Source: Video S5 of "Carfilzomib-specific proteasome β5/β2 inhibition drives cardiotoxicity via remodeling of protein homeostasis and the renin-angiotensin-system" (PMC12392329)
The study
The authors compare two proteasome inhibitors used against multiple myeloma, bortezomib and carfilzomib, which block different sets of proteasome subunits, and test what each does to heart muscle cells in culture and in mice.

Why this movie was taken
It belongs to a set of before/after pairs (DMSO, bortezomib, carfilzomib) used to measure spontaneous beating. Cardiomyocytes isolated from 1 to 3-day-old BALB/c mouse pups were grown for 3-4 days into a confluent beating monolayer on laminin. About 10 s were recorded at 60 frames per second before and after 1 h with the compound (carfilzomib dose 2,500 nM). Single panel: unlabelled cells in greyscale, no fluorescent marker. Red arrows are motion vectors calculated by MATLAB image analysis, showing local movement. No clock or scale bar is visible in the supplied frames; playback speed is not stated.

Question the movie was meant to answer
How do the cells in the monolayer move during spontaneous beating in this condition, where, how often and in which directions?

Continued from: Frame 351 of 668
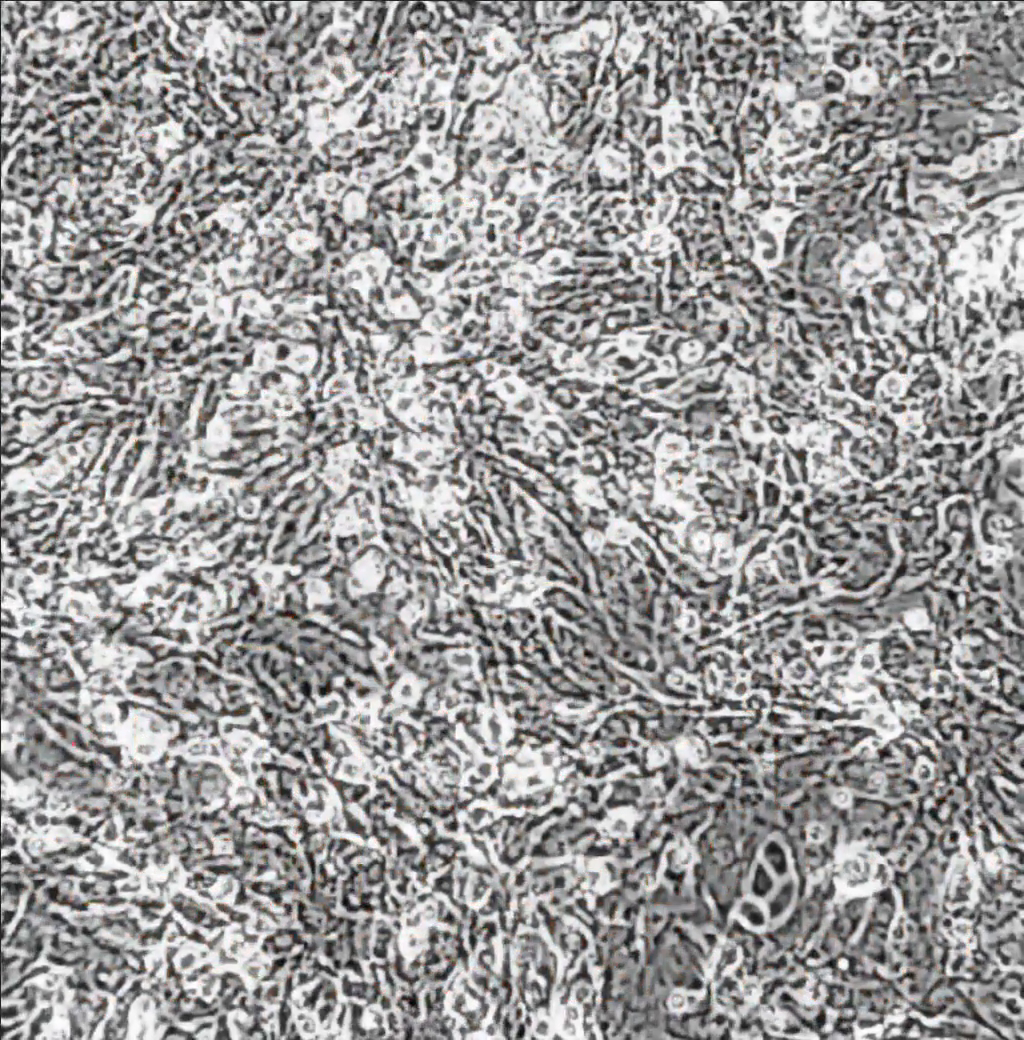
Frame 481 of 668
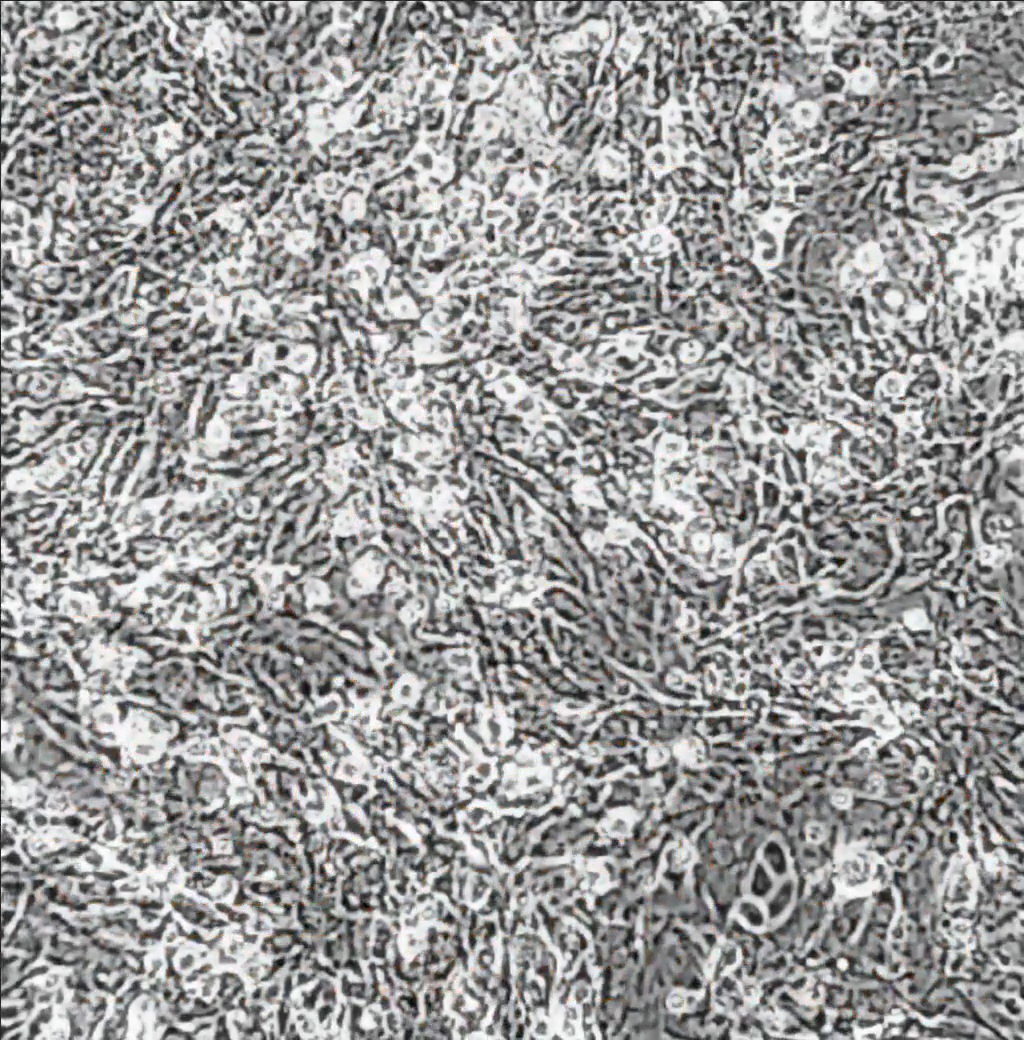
The cardiomyocytes are still contracting as one coupled sheet and relaxing fully, about 2 s later if no frames were dropped. Nearly the whole field again moves within three frames of stillness. Motion is sparse about five frames after that, return motion then spreads, and the sheet is quiet again within 16-19 frames of its last still moment, about 0.3 s.

In one patch of fanned strands, cells on opposite sides draw toward each other at onset and move apart during return, as expected around a local centre of shortening. One side recoils clearly by eight frames after the first widespread movement, while the other is strongest about two frames later. Calcium clearance, cell alignment or elastic load could explain that lag.

A regular rhythm would place 20 or 21 cycles between the first onset and this one, about 155-170 beats per minute, though not every beat was examined. Unchanged resting positions argue against progressive contracture or detachment, but do not identify the treatment.

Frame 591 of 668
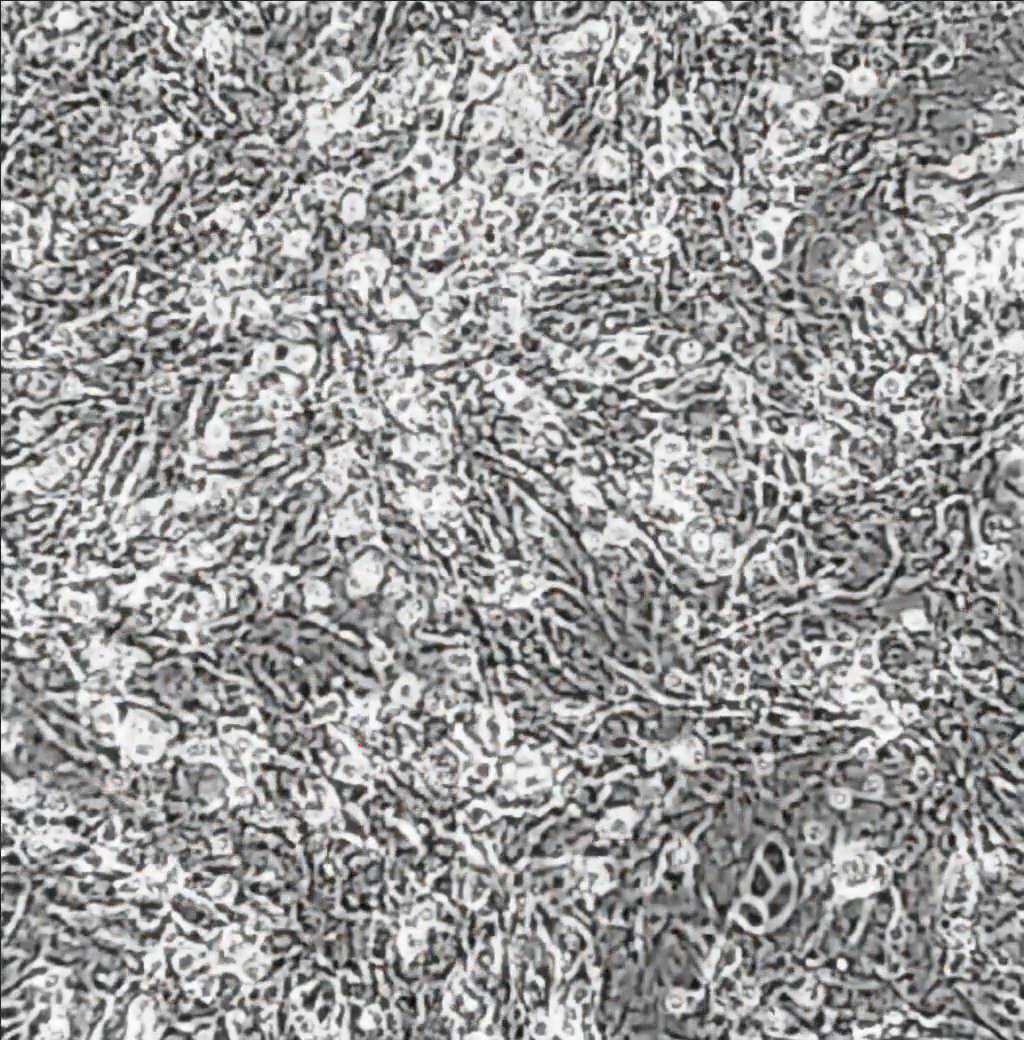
The cardiomyocytes are still beating as one coupled sheet and have again relaxed fully, about 1.8 s later if no frames were dropped. The latest beat hints at where activation begins. Two groups on one side of the sheet move while most cells are still, and nearly the whole field follows within three frames. Two frames after that, motion persists mainly across the sheet and along its lower part; the early side then shows strong return motion, and many of the last movers lie at the far edge. That sequence fits an action potential starting on or entering from that side, though earlier tension development or softer tissue there could look the same. The same side led at frame 7 and in other beats of this interval, so the origin looks stable.

One beat, at about frames 529-545, coincides with a stage jolt: the whole field slides together about as far as moving cells travel in a beat, then returns. Beneath it the cells contract on time and to their usual extent, so this is not an extra or abnormal beat.

Strands next to the early patch pull one way, then recoil along nearly the same axis. Movement still lasts about 0.3 s, and a regular rhythm of roughly 155-170 beats per minute still fits. Cells keep their resting places relative to one another, so there is no visible contracture, and treatment remains unsettled.

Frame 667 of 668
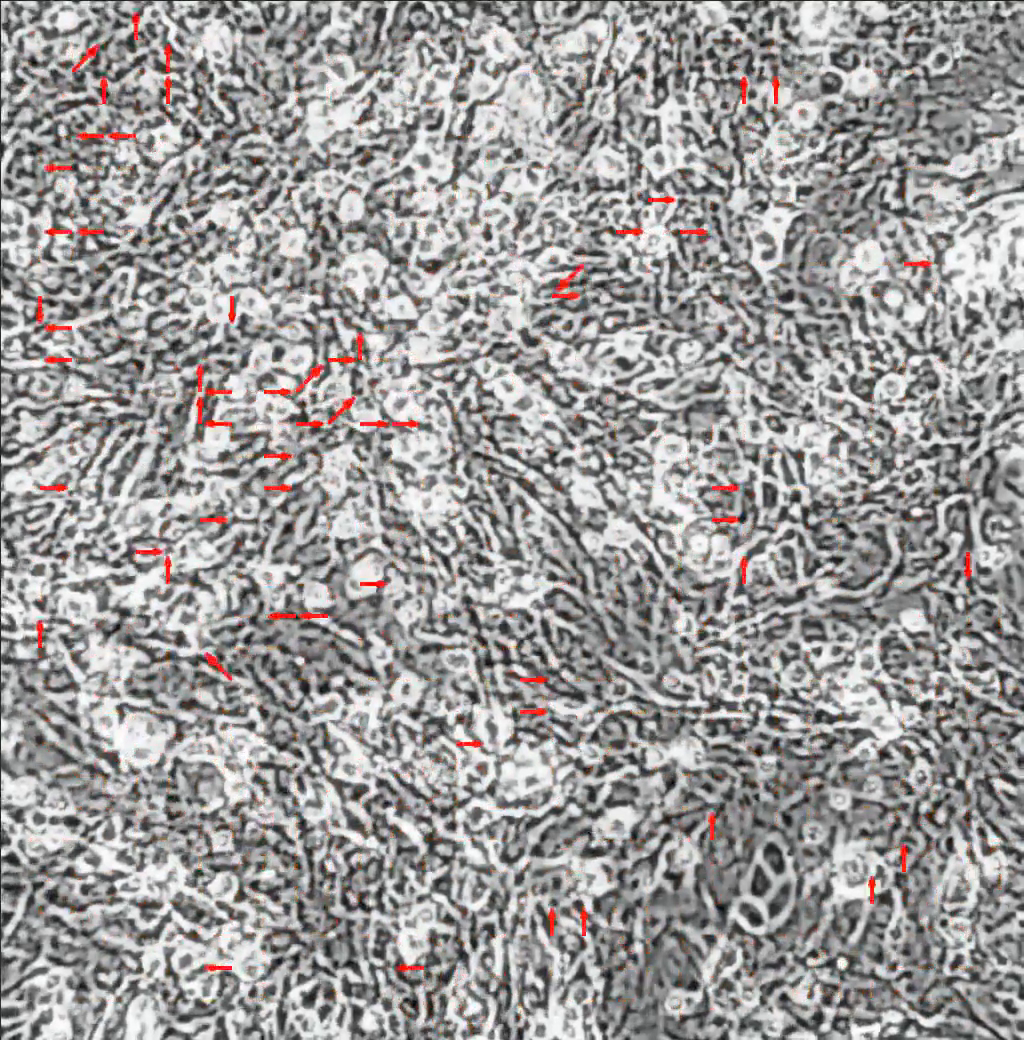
The cardiomyocytes have just begun another relaxation as the movie ends, after one more beat of the same kind. The previous relaxation ends in scattered late recoil, mostly away from the early-moving side, followed by about 4-7 still frames (roughly 0.1 s). In that pause pacemaking cells are probably drifting back toward threshold. Two groups on the early side then move first again, and motion spans the field within three frames, strengthening the case for activation starting on or entering from that side.

Cells flanking the strands there draw together at onset. They are already parting while most of the sheet is at turnaround, so recoil begins early where motion began.

This turnaround's vectors closely match those 22 frames earlier, giving a direct cycle of about 0.37 s, or 164 beats per minute at 60 frames per second. About 30 such cycles fit the whole movie. Coupling and resting positions look preserved, but without its paired recording this sheet cannot show whether carfilzomib was present or changed its beating.

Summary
This confluent sheet of neonatal mouse heart muscle cells beat as one coupled tissue throughout. Spontaneous action potentials probably spread through gap junctions; calcium release then drives sarcomere shortening, and calcium removal allows recoil.

Assuming 60 frames per second with none dropped, the first complete beat began near frame 9 (0.15 s), reversed by about frame 17 and was nearly over by frame 23. Every later beat repeated this: nearly the whole field moved within three frames (50 ms), motion thinned at turnaround, then recoil took about 8-10 frames. Movement lasted 0.2-0.3 s, followed by about 0.1 s of near-stillness.

Displacement recurs about every 22 frames, giving some 30 cycles in 11 s; the interval lengthens by only about 2%, from 21.6 to 22.0 frames. Local displacement reaches the same size in every beat. At frames 529-545 the whole field slides together and returns, a stage jolt; the beat beneath it is on time and of normal size. Apart from a slow uniform drift of the field, cells returned close to their resting places, without visible contracture or detachment.

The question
The movie answers this clearly for movement within the sheet, but not for drug effect. Nearly all the field moves in each beat, about every 0.37 s, or roughly 165 beats per minute. Directions are local: neighbours move together, patches differ, and some cells converge during contraction and part during recoil (frames 11-17, 481, 667). The central fan moves outward, then back along similar axes (frames 17, 243). One side of the sheet leads in each beat. Vector scale varies, so drawn arrow lengths cannot be compared, but measured cell displacement is steady from beat to beat. Of five other recordings in the set, four beat every 16-20 frames and one, only 75 frames long and of a different field, shows no contraction. Their conditions are not labelled, so neither this sheet's treatment status nor any change caused by carfilzomib can be determined.

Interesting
1. The same side shortens first in every beat measured, and the far side follows by roughly 10-20 ms. Activation probably starts on or enters from that side. I am fairly confident of the order and moderately of the cause; softer or faster-contracting tissue could also move first. In other murine cultures activity also starts at the edge, but its site switches often (PMC9541716); here it stayed put for 11 s. Voltage-dye mapping over a wider area would locate the source.

2. The central fan recoils in a repeatable order, one side reaching half-relaxation about three frames (50 ms) before its neighbours. I am fairly sure of the lag, not its cause: slower calcium clearance, fibre alignment or elastic load. Calcium imaging with motion tracking, then blebbistatin, would show whether calcium timing differs without contraction.

3. The fast rhythm stays regular for about 30 cycles. A stable pacemaker is the likelier explanation, but a re-entrant wave circling outside the field could also be regular; I cannot separate them. In rat monolayers on glass, rates above 3 Hz were taken as re-entry (PMC4452796); this mouse sheet runs at about 2.7 Hz, and the other beating sheets of the set are at least as fast if filmed at the same frame rate. Wide-field mapping would reveal a focus or circuit, and a brief pacing burst could test whether the rhythm resets or stops.

